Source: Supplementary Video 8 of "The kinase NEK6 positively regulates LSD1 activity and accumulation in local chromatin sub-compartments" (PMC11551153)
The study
The authors test whether and how NEK6 affects LSD1 activity and its distribution in the nucleus, using reporter assays, purified proteins and light-controlled oligomerisation in living cells.

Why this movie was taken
It belongs to the Corelet experiments in live HEK293 cells. Cells were transiently transfected with a GFP-tagged ferritin core carrying the light-sensitive iLID domain, and with full-length, catalytically inactive LSD1 (K661A) fused to mCherry and SspB. Blue light makes iLID bind SspB, bringing LSD1 onto the cores. Blue light was given for 20 s, then switched off and the cell was imaged. Single panel, confocal (63x objective); red is mCherry, reporting the LSD1 fusion; the GFP core is not shown. There are 20 frames. The file description says 5 s intervals over 2 min, but the methods say 2 s, so timing is uncertain. No clock or scale bar is visible. Videos 8 and 9 share one description, which names only LSD1.

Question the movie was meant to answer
What happens to the distribution of the LSD1 fusion once blue light is removed?

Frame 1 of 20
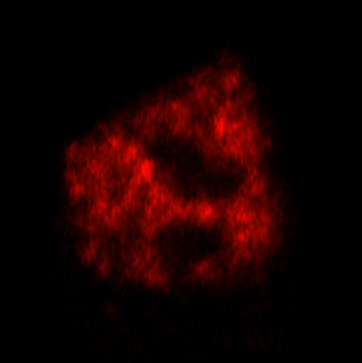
The LSD1 fusion fills a single HEK293 nucleus, and its distribution follows nuclear architecture. It is spread unevenly through the nucleoplasm and largely missing from two cavities that are most likely nucleoli, although no nucleolar or DNA marker confirms this. The faint signal outside this territory fits a mainly nuclear protein. LSD1 normally works on chromatin with partners such as CoREST, removing methyl groups from histone H3, and its disordered N-terminal tail could support weak self-association. The K661A mutation disables catalysis, so any change seen here should not depend on the fusion's own demethylation.

Ferritin assembles into 24-subunit cores, so blue light can gather many LSD1 copies onto one particle through iLID–SspB binding. If LSD1 molecules also attract each other, loaded cores can merge into condensates. In the dark, iLID is known to relax over tens of seconds and release SspB, so the movie tests whether such assemblies come apart.

At this first time point, presumably just after the light, the nucleoplasm holds several brighter patches, including some bordering the cavities, on a mottled background. These may be light-induced LSD1 clusters, but chromatin-bound LSD1 or noise could look similar. Without a pre-light frame or the core channel, only their later behaviour can help separate these possibilities.

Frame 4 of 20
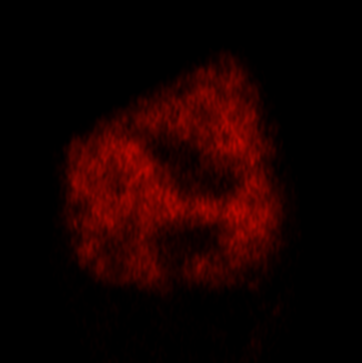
The LSD1 fusion is leaving its patches and spreading out, as expected if light-built clusters are coming apart. The patch on the far side of the larger cavity has already dropped by frame 2. The brightest patch, at the cavity border, barely changes until frame 2 and then falls, from about twice the nucleoplasm average to one and a half times at frame 4. Its neighbour along the same border fades more slowly, and the patch in the bridge between the cavities fades too. By frame 4 rather more than half of the eventual evening-out has happened.

The lost signal reappears elsewhere: dim nucleoplasm gains slightly, and LSD1 rises under the nuclear edge and, by about a fifth, inside both presumed nucleoli. Total signal falls only about 3%, so bleaching cannot explain this. The cavity borders stay sharp, so defocus alone is unlikely, though slight drift could contribute. Both cavities still hold far less LSD1 than the nucleoplasm.

Probably iLID is relaxing and releasing SspB, so each core holds fewer LSD1 copies. Its reported half-life is about 20 s (PMC10793642), so only part should have relaxed in these 6–15 s. A condensate held by many weak contacts can loosen before every copy is released. Patches that persist and then fade make noise or stably chromatin-bound LSD1 less likely.

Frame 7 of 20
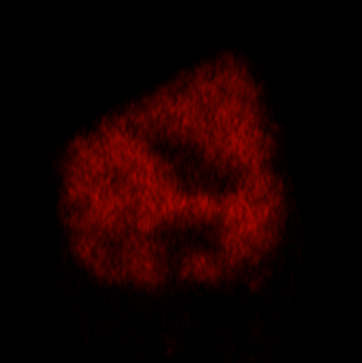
The LSD1 fusion keeps evening out, with smaller changes per frame as fewer clusters remain. The brighter areas beside the larger cavity and toward the tapered end of the nucleus soften through frames 5 and 6, and by frame 7 LSD1 is smoother there, with no new clusters. The slowing needs no separate second phase: the unevenness so far falls along one smooth decay. That fits iLID relaxing core by core, so that gatherings lose LSD1 progressively, and gives no sign of a sudden collapse. Single cores are too small to resolve, so some LSD1 may still be bound to them.

LSD1 also continues to rise inside both presumed nucleoli, from about a fifth of the nucleoplasm level at frame 1 to between a quarter and a third now. The same rise accompanies dispersal in the study's second LSD1 recording. Probably free LSD1 enters nucleoli more easily than LSD1 tied to bulky cores or held in clusters, although light from above and below the focal plane could add to the signal. Most of the fusion still stays outside, filling the bridge between the two cavities, where nuclear architecture and chromatin binding probably shape what unevenness remains. The nuclear edge spreads slightly further, so a small focus or shape change may account for part of the smoothing.

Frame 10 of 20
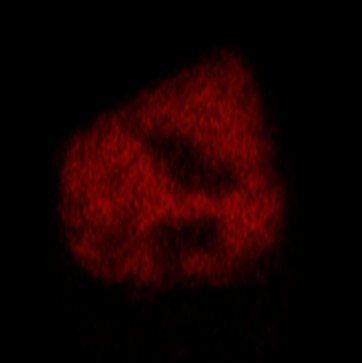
The LSD1 fusion is approaching a steady distribution: from frame 7 to frame 10 the remaining unevenness falls only a little further, no cluster re-forms, and the small bright flecks that come and go between frames are no larger than noise. Nucleoplasmic LSD1 stays broadly even, including in the bridge between the two presumed nucleoli. Both cavities hold LSD1 at roughly a third of the nucleoplasm level; the larger has nearly stopped gaining, and the smaller gains slightly more.

By now 18 to 45 s have passed since the first frame, depending on which interval is right. With a reported iLID half-life of about 20 s (PMC10793642), most iLID should have relaxed at the longer time. At the shorter, about half could still hold SspB, and the lack of clusters would then mean that partly loaded cores cannot sustain a condensate. This movie cannot separate the two.

The larger cavity and nuclear edge shift slightly, probably through small nuclear movement or focus drift. The cavities' persistence suggests that they belong to nuclear architecture and do not depend on the light-induced LSD1 assemblies.

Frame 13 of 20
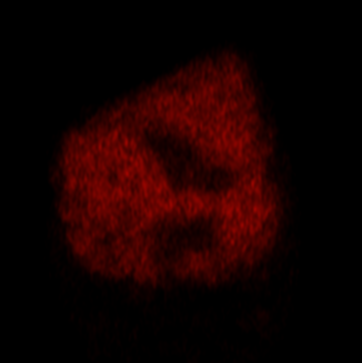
The LSD1 fusion stays dispersed, with no lasting cluster forming between frames 10 and 13; a brighter fleck in the bridge between the presumed nucleoli at frame 12 is gone by frame 13 and is within noise. About 24 to 60 s after the first frame, this is close to what a dark-state nucleus should look like: in the study's recording of LSD1 cluster formation, the fusion is similarly even at the first frame and turns patchy under blue light. The yellow-green light normally used to excite mCherry is barely absorbed by iLID's flavin, so imaging should not drive SspB back onto the cores.

A steady pattern need not mean still molecules. LSD1 is probably diffusing and binding chromatin briefly, with arrivals and departures nearly balanced. The signal shows hardly any further dimming, so bleaching is unlikely to be hiding clusters.

An island of LSD1 between the smaller cavity and the nuclear edge persists. It stands out against the cavity but is dimmer than most of the nucleoplasm, and it has not faded while the patches did. It is therefore probably nucleoplasm wedged beside a nucleolus and not a slow-dissolving remnant.

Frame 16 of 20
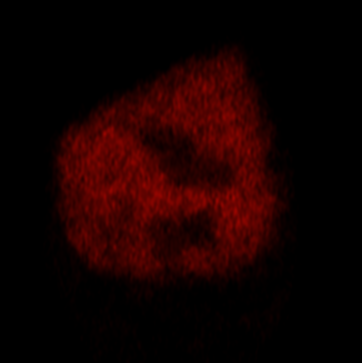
The LSD1 fusion stays dispersed, and no cluster forms between frames 13 and 16, about 30 to 75 s after the first frame. The island between the smaller cavity and the nuclear edge keeps roughly its brightness and moves with its surroundings. A dissolving remnant should have faded by now, so this favours nucleoplasm wedged beside a nucleolus, although LSD1 held stably on chromatin could look the same.

The nucleus creeps toward its tapered end by about 2% of its length, carrying both presumed nucleoli along. The larger cavity's border changes shape a little, while the bridge of nucleoplasm between the two cavities keeps its width. Nucleoli are irregular three-dimensional bodies, so a small tilt or focus shift would probably cut them at a different level. For that reason small changes in cavity signal during this creep say little about LSD1 entering them. Both cavities still hold only about a third of the nucleoplasm's LSD1. The unchanged pattern suggests that LSD1 released from the clusters has joined a freely exchanging nuclear pool, most of it in the nucleoplasm.

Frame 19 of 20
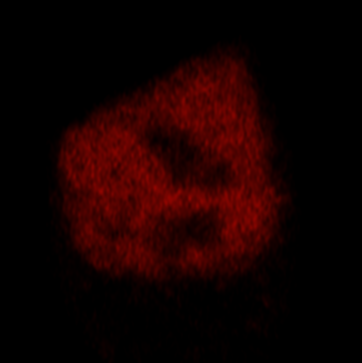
The LSD1 fusion remains dispersed about 36 to 90 s after the first frame, and no cluster forms between frames 16 and 19. A bright spot in the island beside the smaller cavity at frame 17 weakens by frame 18, so it is not a growing assembly. The island itself persists, and both presumed nucleoli keep LSD1 at roughly a third or a little more of the nucleoplasm level, despite small changes in their outlines that fit slight movement or focus drift.

If the early patches were built by light, this long plateau suggests that self-attraction among LSD1 molecules is too weak, at this expression level, to sustain visible condensates without the multivalency the cores provide. It would also argue against clusters having hardened into stable aggregates during the 20 s of light, since those should have outlasted iLID's relaxation. Another Corelet system, carrying disordered regions of a viral protein, likewise dissolves its droplets once blue light stops (PMC8924372). Reversibility alone does not prove liquid-like condensation: ordinary core-bound clusters could also disperse. Fusion of droplets, recovery after bleaching or a second light pulse would test that, and none is shown here.

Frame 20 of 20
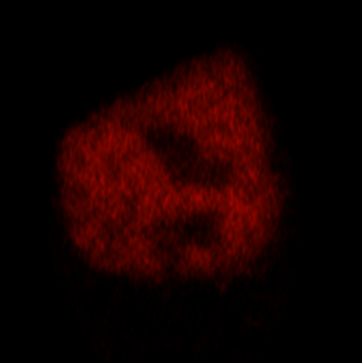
The LSD1 fusion ends the movie dispersed. From frame 19 to frame 20, about 38 to 95 s after the first frame, no cluster forms. LSD1 still fills the bridge between the presumed nucleoli and the island beside the smaller cavity, and both cavities keep only a little over a third of the nucleoplasm level. Their slight changes in outline are within the drift seen earlier.

Across the whole movie, redistribution slowed smoothly and then levelled off, so the early patches were short-lived and the even state is stable in the dark. As patches faded, LSD1 rose in both presumed nucleoli and near the nuclear edge, while total signal fell by only about 6%: the fusion moved and was not simply bleached. That is best explained by iLID releasing SspB and the cores losing multivalency. Without a pre-light frame or the core channel, this recording cannot by itself prove that light built the patches or that LSD1 has fully returned to its starting state, although the study's recording of another cell shows an even LSD1 nucleus turning patchy under light. Because the fusion is catalytically inactive and no NEK6 comparison is shown, it also does not reveal how NEK6 might alter this behaviour.

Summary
LSD1 is a chromatin-bound demethylase, here made inactive and tethered by light to multivalent ferritin cores. Blue light makes iLID bind SspB and gathers many LSD1 copies on each core; in the dark, iLID relaxes and lets them go. At frame 1, the LSD1 fusion fills one HEK293 nucleus unevenly, with brighter patches, some bordering the larger of two presumed nucleoli. The patches fade along one smooth decay with a time constant of 3–4 frames (6–8 s at 2 s per frame, 15–20 s at 5 s). A little over half of the evening-out is done by frame 4 and more than 80% by frame 7. Meanwhile LSD1 rises near the nuclear edge and inside both presumed nucleoli, from about a fifth to about a third of the nucleoplasm level by frame 10, and only slightly in dim nucleoplasm. Total signal falls only about 6%. From frame 10 to frame 20 (38–95 s), LSD1 stays dispersed and no lasting cluster forms. Probably the cores lose LSD1 copies until they can no longer hold clusters together, and the released protein joins a freely exchanging nuclear pool. The nucleus drifts slightly, which explains some changes in outline.

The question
After blue light is removed, the LSD1 fusion goes from patchy to nearly even within the nucleoplasm and stays that way. Frames 1–4 show most of the change, frame 7 shows its near-completion, and frames 10–20 show the plateau. The movie answers the question partly. The dispersal is visible and is not bleaching, but slight focus drift may contribute to the smoothing, only one nucleus is shown, and the timing is uncertain. With no pre-light frame or core channel, it cannot by itself prove that light built the patches, that LSD1 left the cores, or that it fully returned to its starting state. Companion recordings of other cells support the reading: in Video 4 an even LSD1 nucleus turns patchy under light, and in Video 9 another patchy nucleus evens out, in about half as many frames. It does not test NEK6.

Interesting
The brightest early patch borders the larger presumed nucleolus. Clusters may start where LSD1 is already concentrated, perhaps on perinucleolar chromatin, or they may be pushed against the nucleolar edge. Confidence is low with one cell. Co-imaging a nucleolar marker and DNA across many cells, with frames before light, would test it.

Dispersal is more than half complete within 6–15 s, whereas iLID's reported half-life in the dark is about 20 s (PMC10793642). Clusters may need many LSD1 copies per core and loosen before most are released. At 5 s per frame the two rates come close, so confidence is low. Timed imaging of both channels, with slower- and faster-reverting iLID variants, would test whether clusters vanish while cores still carry LSD1.

Presumed nucleoli exclude LSD1 throughout, but less after dispersal. The same rise occurs in Video 9, and light lowers their signal in Video 4. Attachment to bulky cores, or capture in clusters, may keep LSD1 out of nucleoli, while free LSD1 can enter. Confidence in the change is moderate to high, but in its cause low, since out-of-focus light could add to it. Nucleolar co-staining with the core channel, mCherry-SspB alone and LSD1 truncations would help.

